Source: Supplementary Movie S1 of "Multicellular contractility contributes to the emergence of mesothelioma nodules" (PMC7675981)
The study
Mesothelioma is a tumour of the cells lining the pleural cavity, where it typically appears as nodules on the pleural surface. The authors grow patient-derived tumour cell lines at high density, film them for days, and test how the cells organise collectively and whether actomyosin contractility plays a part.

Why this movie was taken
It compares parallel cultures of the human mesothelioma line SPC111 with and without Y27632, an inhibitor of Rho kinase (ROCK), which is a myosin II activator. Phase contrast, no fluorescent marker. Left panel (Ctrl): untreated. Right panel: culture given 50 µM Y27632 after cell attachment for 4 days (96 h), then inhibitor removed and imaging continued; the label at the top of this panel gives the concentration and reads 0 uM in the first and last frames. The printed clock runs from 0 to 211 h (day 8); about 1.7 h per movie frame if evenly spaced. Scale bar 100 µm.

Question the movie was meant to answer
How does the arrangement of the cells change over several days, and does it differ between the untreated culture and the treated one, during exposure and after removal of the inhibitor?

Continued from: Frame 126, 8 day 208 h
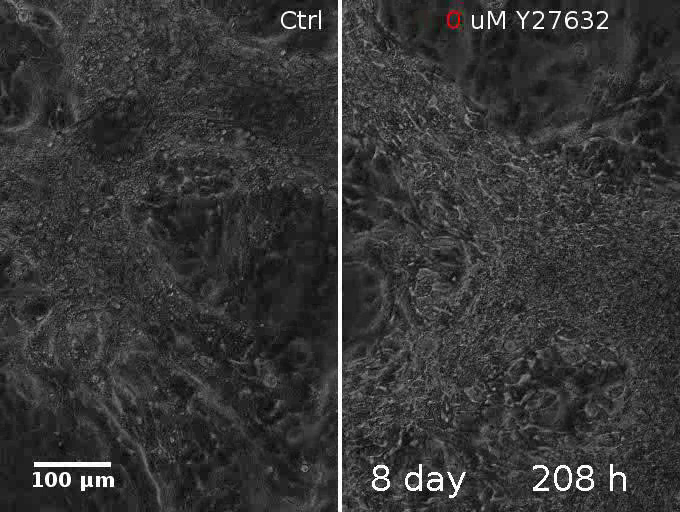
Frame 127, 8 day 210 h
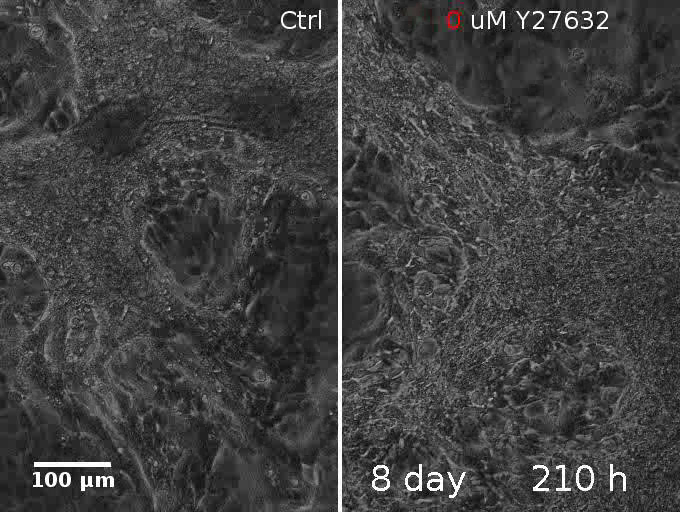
The untreated cells have nearly finished closing off part of their thin region. The central thin domain is by 210 h a rounded pocket with a smooth rim, separated from the broader domain by a granular strand of cells that has lain there since about 195 h, so this partition was gradual. A second thin domain at the sheet's side also shows a curved margin. The rimmed lobe now reads as elongated, nested folds, and the sharp cord below it as several strands. Both cultures turn brighter and crisper together in this one frame, so a focus or illumination shift exaggerates how sharply rims and folds stand out. ROCK-myosin tension along shared margins could still round the pocket while cells migrate across its open side. The two dark patches in the thick band persist.

In the washed-out culture the oblique band and the curved strands around its lobe persist, the top domain keeps its smooth arc, and cells in the lower thin patch become less distinctly outlined. Both cultures therefore end in similar thick-thin patterns, consistent with reversible ROCK inhibition, but with one culture each and different starts, this is not proof.

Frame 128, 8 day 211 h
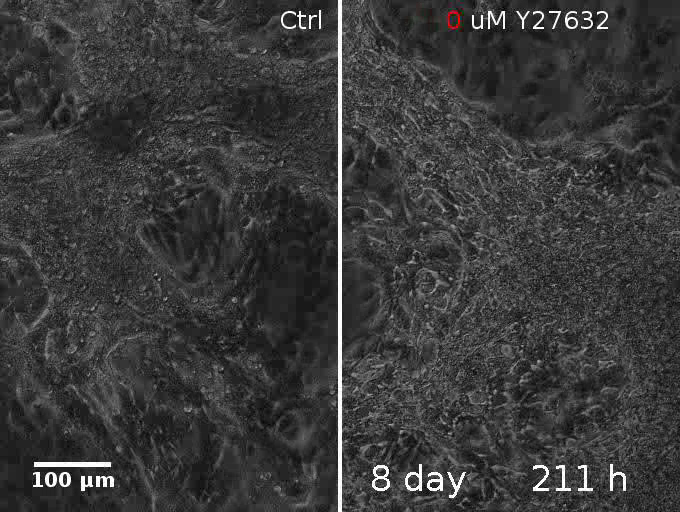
The untreated cells keep their thin pocket closed off. The granular strand still separates it from the broad domain beside it, as it has for many hours. The pocket now tapers, with one straighter flank and a shorter lower end, as granular cells lie over part of its former floor. Shared-edge tension could straighten that flank, while cells spreading inward would shorten the pocket. The nested folds below largely soften, leaving one short curved ridge, but brightness and sharpness also fall back in both cultures, so focus may account for much of this. The two dark, dense patches in the thick band remain, roughly 80 and 90 µm across, and are the control's best candidates for nodule cores.

The washed-out culture changes little: its oblique band and the top domain's arc persist, and curved strands still wrap the lobe, with rounded cells at its centre. Seventy hours after inhibitor removal, its cells maintain thick bands and a small mound, and smooth thin domains occupy about a quarter of the field, approaching the control's share. This is consistent with reversible ROCK inhibition, with thickening perhaps less advanced than in the control, which was never inhibited.

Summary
SPC111 cells form a crowded layer in which adhesions anchor cells to the substrate and junctions couple neighbours. ROCK normally sustains myosin II activity, so these contacts can transmit tension. From a nearly confluent start at 0 h, both cultures rearranged. The future treated culture began with more clumps and built ridges and cords by 36 h, before any drug. In the first frame labelled 50 µM (48 h) its relief largely collapsed, and smooth thin domains fell from about 25% of the field to 7%. Through 140 h its cells stayed mostly in a granular sheet and grew still, their drift slowing from about 2 to 1 µm/h; some thin, cell-lined patches widened or gained curved rims, but most were covered, leaving about 4%. Untreated cells kept moving at about 2–2.5 µm/h and gathered into thick bands around broad thin domains (20% to about 30%), with dark, dense patches in one band from about 190 h. After washout (141 h), the treated cells moved about twice as fast again, formed smooth-margined domains by 168 h, and by 195–211 h had a dense oblique band with a small wrapped mound and thin domains over about 25% of the field. Restored contractility probably drove this, with migration and proliferation contributing.

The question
The movie answers this fairly clearly. Untreated cells changed from a fairly even layer (0–36 h) to a stable thick–thin pattern (91–211 h) whose dense bands match what the authors call nodules. Treated cells lost their cords at 48 h, and at 140 h they still formed a nearly continuous granular sheet. After removal they built broad bands and domains resembling the control's (168, 211 h). This supports a reversible need for ROCK activity in building or keeping nodule-like aggregates, although inhibition did not stop all rearrangement. The authors' other movies agree: 100 µM Y27632 had a similar effect at the same times, and blebbistatin, which inhibits myosin II directly, also prevented contractile nodules. Limits remain: the cultures differed from the start, each is a single field here, the control also shifted at both drug changes, and neither height nor tension was measured.

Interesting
First, thin domains often contain outlined cells, so the sheet may separate into thick and thin layers rather than tear open. I am fairly confident they are cell-covered where outlines show, but less so about layering and about how thick the dark patches are. Confocal stacks with membrane and nuclear labels would test this.

Second, the sheet slowed under inhibitor and sped up after washout. Y27632 increases migration in hepatic stellate cells [PMC9888688], so here much of the motion may be collective pulling rather than single-cell crawling. I am moderately confident in the speeds and less in the cause, since crowding also rose. Tracking labelled nuclei and measuring traction would separate these. Smooth curved rims still formed under inhibitor (60 and 100–103 h), perhaps through residual myosin activity.

Third, relief vanished within about one frame interval but took a day or more to return at large scale, although some curved edges reappeared at once. Release of tension may be fast, while rebuilding requires cells to move and reconnect. I am moderately confident in the asymmetry, less in its cause, because handling or focus may exaggerate the collapse. Vehicle-exchange controls, minute-scale imaging, traction microscopy and proliferation block after washout would help.

